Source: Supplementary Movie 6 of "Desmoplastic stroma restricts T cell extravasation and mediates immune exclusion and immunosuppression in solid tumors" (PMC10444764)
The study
The authors treat mice carrying pancreatic tumours with T cells engineered to attack either tumour cells (mesothelin target) or a subset of fibroblasts (FAP target), and ask how the tumour's stroma affects T cells.

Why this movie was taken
It belongs to a set comparing T cells in stroma-rich and tumour-cell-rich (nest) regions at different days. Mouse 4662 pancreatic cancer cells were grown under the skin of C57BL/6 mice; FAP-CAR T cells were injected into a vein and the tumour was removed 7 days later. A fresh, live 500 µm slice was filmed by two-photon microscopy at 37 °C, in a tumour-nest region. Green: EGFP, FAP-CAR T cells. Blue (cyan in the paper's figures): mCerulean, tumour cells. Magenta: CD90.2 antibody, stromal cells. Grey-white: second harmonic signal, fibrillar collagen. Each frame is a maximum projection of a 70–90 µm stack (5 µm steps). Single panel, 13 frames; no clock is printed and the frame interval is uncertain. Scale bar 100 µm.

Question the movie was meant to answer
Where are the FAP-CAR T cells relative to tumour cells, stromal cells and collagen, and do they move?

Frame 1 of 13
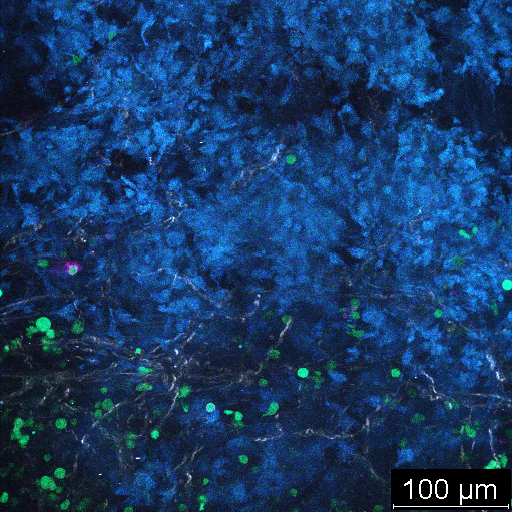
At day 7 the FAP-CAR T cells are inside the tumour but unevenly spread. About four in five EGFP-positive bodies sit where mCerulean tumour cells thin out and collagen fibres run, while only a few lie within the packed nest. Pancreatic tumours normally shelter such nests behind fibroblasts and the collagen they deposit. In slices of other carcinomas, T cells gather in this stroma and collagen shapes their movement (PMC4600956), although in human pancreatic cancer collagen layout did not predict T-cell position (PMC8344977). These T cells recognise FAP on fibroblasts, not the cancer cells, so those in the nest have probably wandered in or been let in by a changed stroma; the movie cannot say which.

The stroma here is sparse: collagen forms thin, broken strands, and CD90.2 is almost absent. That fits fibroblast killing and matrix loss, but a nest would be stroma-poor anyway, and one field cannot separate the two. The clearest CD90.2 signal rings a single T cell at the nest's edge. It may be a stromal cell or its remnants in contact, or CD90.2 on the T cell itself, since mouse T cells can carry this marker, though its neighbours show no such ring.

Many T cells are round, a few elongated or irregular. Elongation suggests crawling; round cells may be paused, arrested or dying. The coming frames test which ones move, though overlap in this projection does not prove contact.

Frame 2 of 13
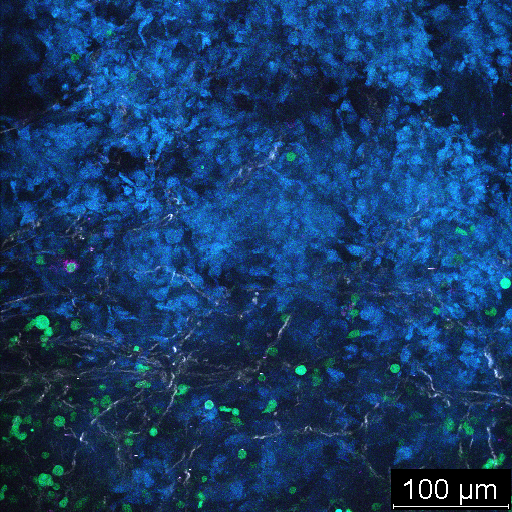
Most FAP-CAR T cells stay put over this interval. Round cells in the collagen-rich area and the few within the nest keep their places relative to neighbouring fibres and tumour cells; the roughly 2.5 µm shift they share with the collagen is slice drift, not crawling. They may be paused, held by contacts or confinement, or no longer viable, and one unknown interval cannot separate these.

A minority do change. Near the centre of the T-cell-rich area, one small group is rearranged and includes an elongated cell, while an irregular cell at the nest border becomes more spindle-like. Another, in a gap at the nest's far edge, goes from thin, dim and branched to a brighter lobed body. This probably reflects actin-driven shape change and short-range probing, or a change of depth. By the collagen strands on the far side, one T cell is lost from its place and another appears about 15–20 µm away, possibly the same cell moving, or a different one entering the imaged depth.

The CD90.2-ringed T cell keeps a ring of the same shape, so the association looks stable, although the signal is already about a quarter weaker. Collagen and tumour cells show no clear remodelling, and no T cell clearly enters the nest.

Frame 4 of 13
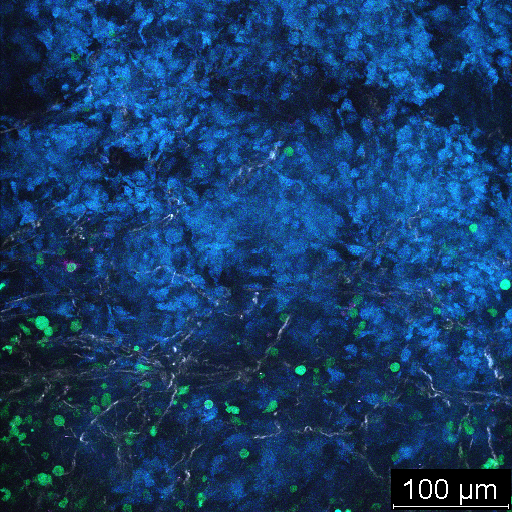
One FAP-CAR T cell inside the tumour nest pulls in its rear, so the few cells there are not all arrested. From the start it has looked like two neighbouring EGFP-positive bodies, one elongated and one compact, about 10 µm apart. The elongated body now empties abruptly while the compact one stays in place and brightens, and their combined EGFP hardly changes. This fits one dumbbell-shaped cell whose front is already lodged between tumour cells and whose rear is drawn up to it, probably by myosin, moving its centre about 6–7 µm; two cells coming to overlap in the projection would look similar. A round T cell elsewhere in the nest also shifts about 5 µm, alongside the end of an isolated collagen strand that itself stays still, so a round shape does not rule out movement.

Other T cells change shape. Beside the brightest cluster, one separates slightly and elongates; near the centre of the collagen-rich area, an extended cell draws into a compact group; and one at the nest border turns and stretches. Most bright round T cells stay still, so motility differs between cells.

The CD90.2 ring drops to about a third of its first-frame signal while keeping its outline, which fits bleaching of the antibody label better than lost contact. Collagen shows no remodelling, so this movement needs no visible rearrangement of fibres.

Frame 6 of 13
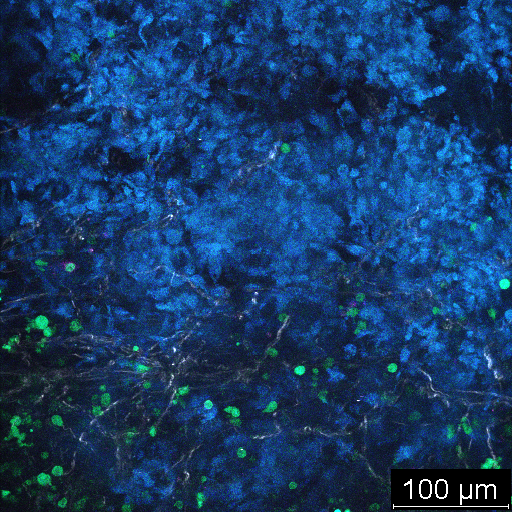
The FAP-CAR T cell that drew in its rear now probes between tumour cells. Its compact body first dims and grows a short process; then the main body stands in the same place, with about half its earlier signal, and a small EGFP-positive part lies about 16 µm beyond, on the side the process pointed to. This fits a cell pushing a long extension through a tight gap, with a thin neck too faint to see while the nucleus, its stiffest part, probably stays behind. Fragmentation, movement out of the imaged depth or a second T cell entering it could look similar.

The round nest T cell beside the end of the collagen strand creeps on by about 4 µm relative to the fibre, remaining round. At the nest border, T cells rearrange locally: one beside the CD90.2-ringed cell flattens, and another in the collagen-rich area becomes teardrop-shaped, both signs of an active cytoskeleton. Most of the brightest round cells stay fixed, so motility still differs between neighbours.

CD90.2 persists weakly, mainly along one side of the ringed cell, at about a quarter of its starting signal. The tumour mass shows no clear loss, and no T cell is seen crossing from stroma into the nest.

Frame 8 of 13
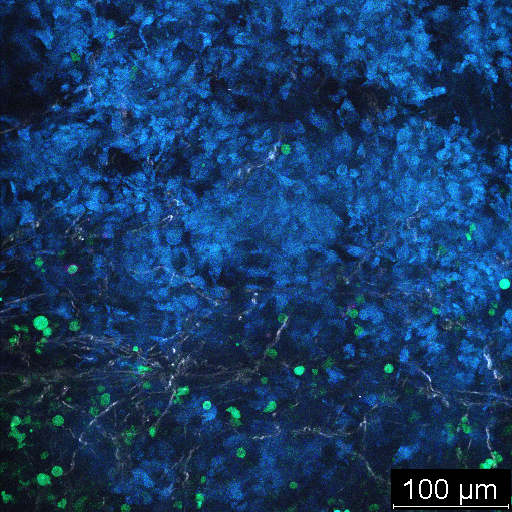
The motile FAP-CAR T cell in the nest gathers itself and turns, so it is probing its surroundings rather than advancing steadily. The distant small part is gone and the cell shows a compact, bilobed body, then stretches along a new axis, roughly at right angles, into two connected lobes about 8 µm apart. That favours one deforming cell over fragmentation, and net progress is small. It probably withdrew a protrusion and sent another into a different gap between tumour cells.

At the nest border, the flattened T cell beside the CD90.2-ringed one rounds up, leaving a small EGFP-positive piece close by, perhaps a trailing tail. A T cell in a gap at the nest's far edge, compact until now, also begins to split into a round body and a smaller lobe. Irregular T cells around the brightest cluster rearrange, while its round members stay fixed. One bright round T cell near the collagen strands creeps about 3 µm, so roundness alone does not mean complete arrest.

CD90.2 around the ringed cell is nearly gone, at about a tenth of its first-frame level, while a smaller, dimmer CD90.2 patch by T cells farther along the border holds. Collagen and tumour mass hold steady, and no T cell visibly crosses into the nest.

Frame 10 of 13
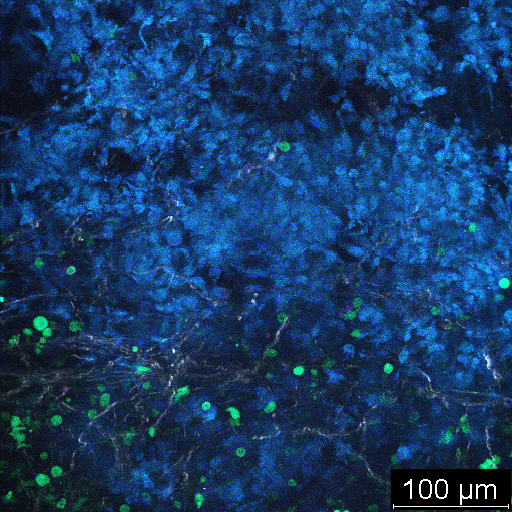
One FAP-CAR T cell streams along a gap at the nest's far edge, the clearest displacement of this interval. It was a compact body with a small lobe; it next appears as a beaded chain about 15 µm long reaching toward a fixed bright round T cell, and then as a small compact body beside that cell, about 14 µm from where it began. The chain joining the two sites makes a crawl, with a long stretched body and a rear drawn up behind, likelier than one cell leaving and another arriving. Its EGFP falls to roughly a third meanwhile, so part of it has probably moved out of the imaged depth; a fragmenting, dying cell could also look beaded and fade.

The motile T cell in the nest does the opposite and pulls itself together. Its two lobes merge into one compact body by the middle of the interval and stay near where the upper lobe had been. It probably retracted by myosin-driven contraction, leaving almost no net progress, so this is local searching between tumour cells.

Other nest T cells also reshape: a dim elongated one shortens and shifts by about 3 µm, while a small one farther from the stroma stretches. The irregular T cells by the brightest cluster become rounder. CD90.2 around the ringed cell is now barely detectable. Most bright round T cells, the collagen and the tumour mass hold steady.

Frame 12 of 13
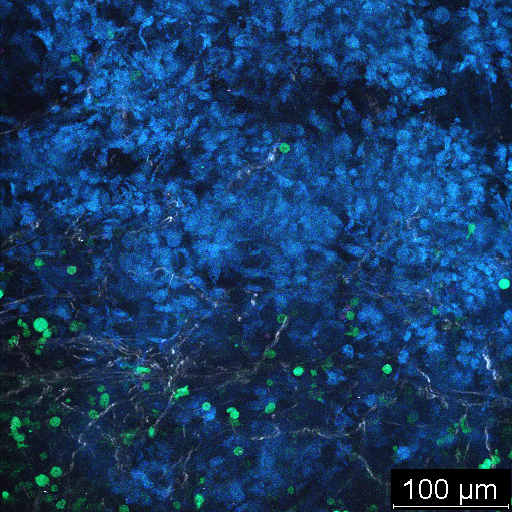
The motile FAP-CAR T cell in the nest is probing again: its compact body grows a short tail-like process, then becomes elongated and irregular, while its centre moves only about 2 µm. This renewed cycle supports local searching between tumour cells, probably with actin pushing out a process and myosin later pulling it back, without steady advance. By contrast, the T cell that streamed along the gap at the nest's far edge breaks into faint pieces and is then lost from view, having left the imaged depth or died.

Other FAP-CAR T cells also reshape. One at the edge of the field extends into view and then withdraws, and an irregular cell beside the brightest cluster stretches into a curved shape. Among the collagen strands on the far side, one cell bends into a thin arc along the fibres, and its neighbour stretches away into a dimmer, longer body; squeezing along fibres or moving in depth could explain both. A small round EGFP-positive body near the dense fibres is lost from its place, perhaps having left the imaged depth.

At the nest border, one T cell becomes lobed near the small surviving CD90.2 patch; the ring around the other border cell has faded into background. Most bright round cells, the collagen and the tumour mass stay put, and no T cell visibly enters the nest.

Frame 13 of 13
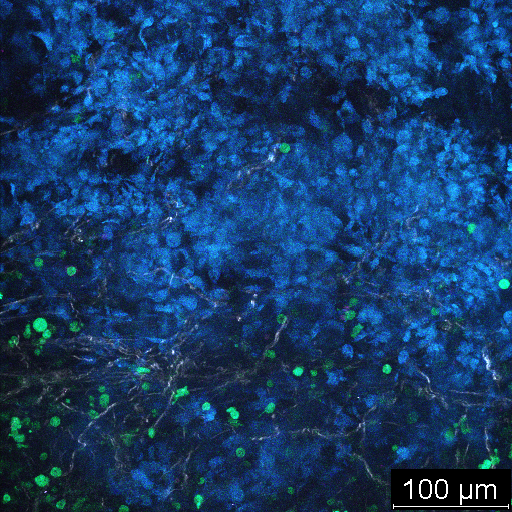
The motile FAP-CAR T cell in the nest gathers itself up again: its irregular, elongated body becomes compact and nearly round, with its centre almost unmoved. It has probably retracted its process by myosin-driven contraction, completing another probing cycle without advance.

The curved T cell beside the brightest cluster also shortens into a compact body, while the lobed cell at the nest border draws out into a more slender shape. Among the far-side collagen strands, the stretched neighbour is rounder and clearer again, so it had probably changed shape or depth rather than been lost. A dim EGFP-positive cell appears among tumour cells on the other side of the nest; with no visible path from the stroma, it may simply have entered the imaged depth.

The T cell that began with a CD90.2 ring remains in place without one, so it did not leave its position as the label faded. Collagen and tumour mass hold steady. Over the movie, FAP-CAR T cells remain mostly in the collagen-rich area; a minority search locally or move a body length or so, and no stroma-to-nest crossing is seen.

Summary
FAP-CAR T cells recognise FAP-positive fibroblasts, so they have no direct target on the cancer cells; any access to them would come through a changed stroma or by wandering. With no clock, I time events by frame. In frame 1, about four in five EGFP-positive bodies occupy the collagen-containing region where tumour cells thin out, and a few sit inside the nest. This distribution lasts to frame 13.

Motility is mostly local and belongs to a minority. One nest T cell begins as an elongated and a compact part, draws the rear into the front (frames 3–4, centre moving about 6–7 µm), then extends (frames 5–6), turns (frame 8), regathers (frames 9–10), extends again (frame 12) and rounds up (frame 13), with little further progress. This fits cycles of protrusion and contraction, probably driven by actin and myosin; back-and-forth movement is known for T cells confined in other tumours (PMC4600956). A second T cell, in a gap at the nest's far edge, stretches into a chain and shifts about 14 µm (frames 8–10), then is lost from view by frame 12. T cells at the nest border and around the brightest cluster reshape, while most bright round neighbours stay nearly fixed. CD90.2 around one T cell fades steadily to background, but collagen and the tumour mass show no clear remodelling.

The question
The movie answers this partly. FAP-CAR T cells lie mainly in the collagen-containing area beside the nest, with several among tumour cells (frames 1–13). CD90.2 is sparse, clearest around one border T cell in frame 1, so the stromal relationship is poorly resolved. Some T cells do move: three in or beside the nest shift by about 6–14 µm, and others mainly change shape. Most move little, and no crossing from stroma into nest is visible. The projection cannot prove contact, the uncertain interval prevents speeds, and one field cannot show whether CAR activity shaped this distribution.

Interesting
1. A round nest T cell beside an isolated collagen strand creeps about 8 µm between frames 3 and 6, and about 10 µm by frame 10, then nearly stops. It travels along the strand's end while the gap between its centre and the fibre closes from about 15 to 7 µm. Collagen might guide or hold it. Movement is certain; guidance is a guess. Three-dimensional tracking with collagenase or integrin blockade could test it.

2. The CD90.2 ring halves about every two to three frames and keeps its outline while its T cell stays put. CD90.2 fades in companion movies from this study too, so bleaching of the antibody label is the likeliest cause; shedding or internalisation is not needed. A dimmer patch near other border T cells persists, which bleaching alone does not explain; it may be autofluorescence or differ in depth. Imaging at varied laser dose, FAP co-staining and congenic CD90.1 T cells would help.

3. The brightest T cells are mostly round and static, and brighter cells keep their outlines somewhat better, but this is not a rule: the motile nest cell is among the brightest, and one bright round cell creeps about 6 µm. In tumour slices, round, still T cells near the cut surface can reflect slicing damage (PMC4600956), so the static ones may be dying, paused or simply shallow. Viability dye, calcium imaging and depth-matched tracking could separate these.

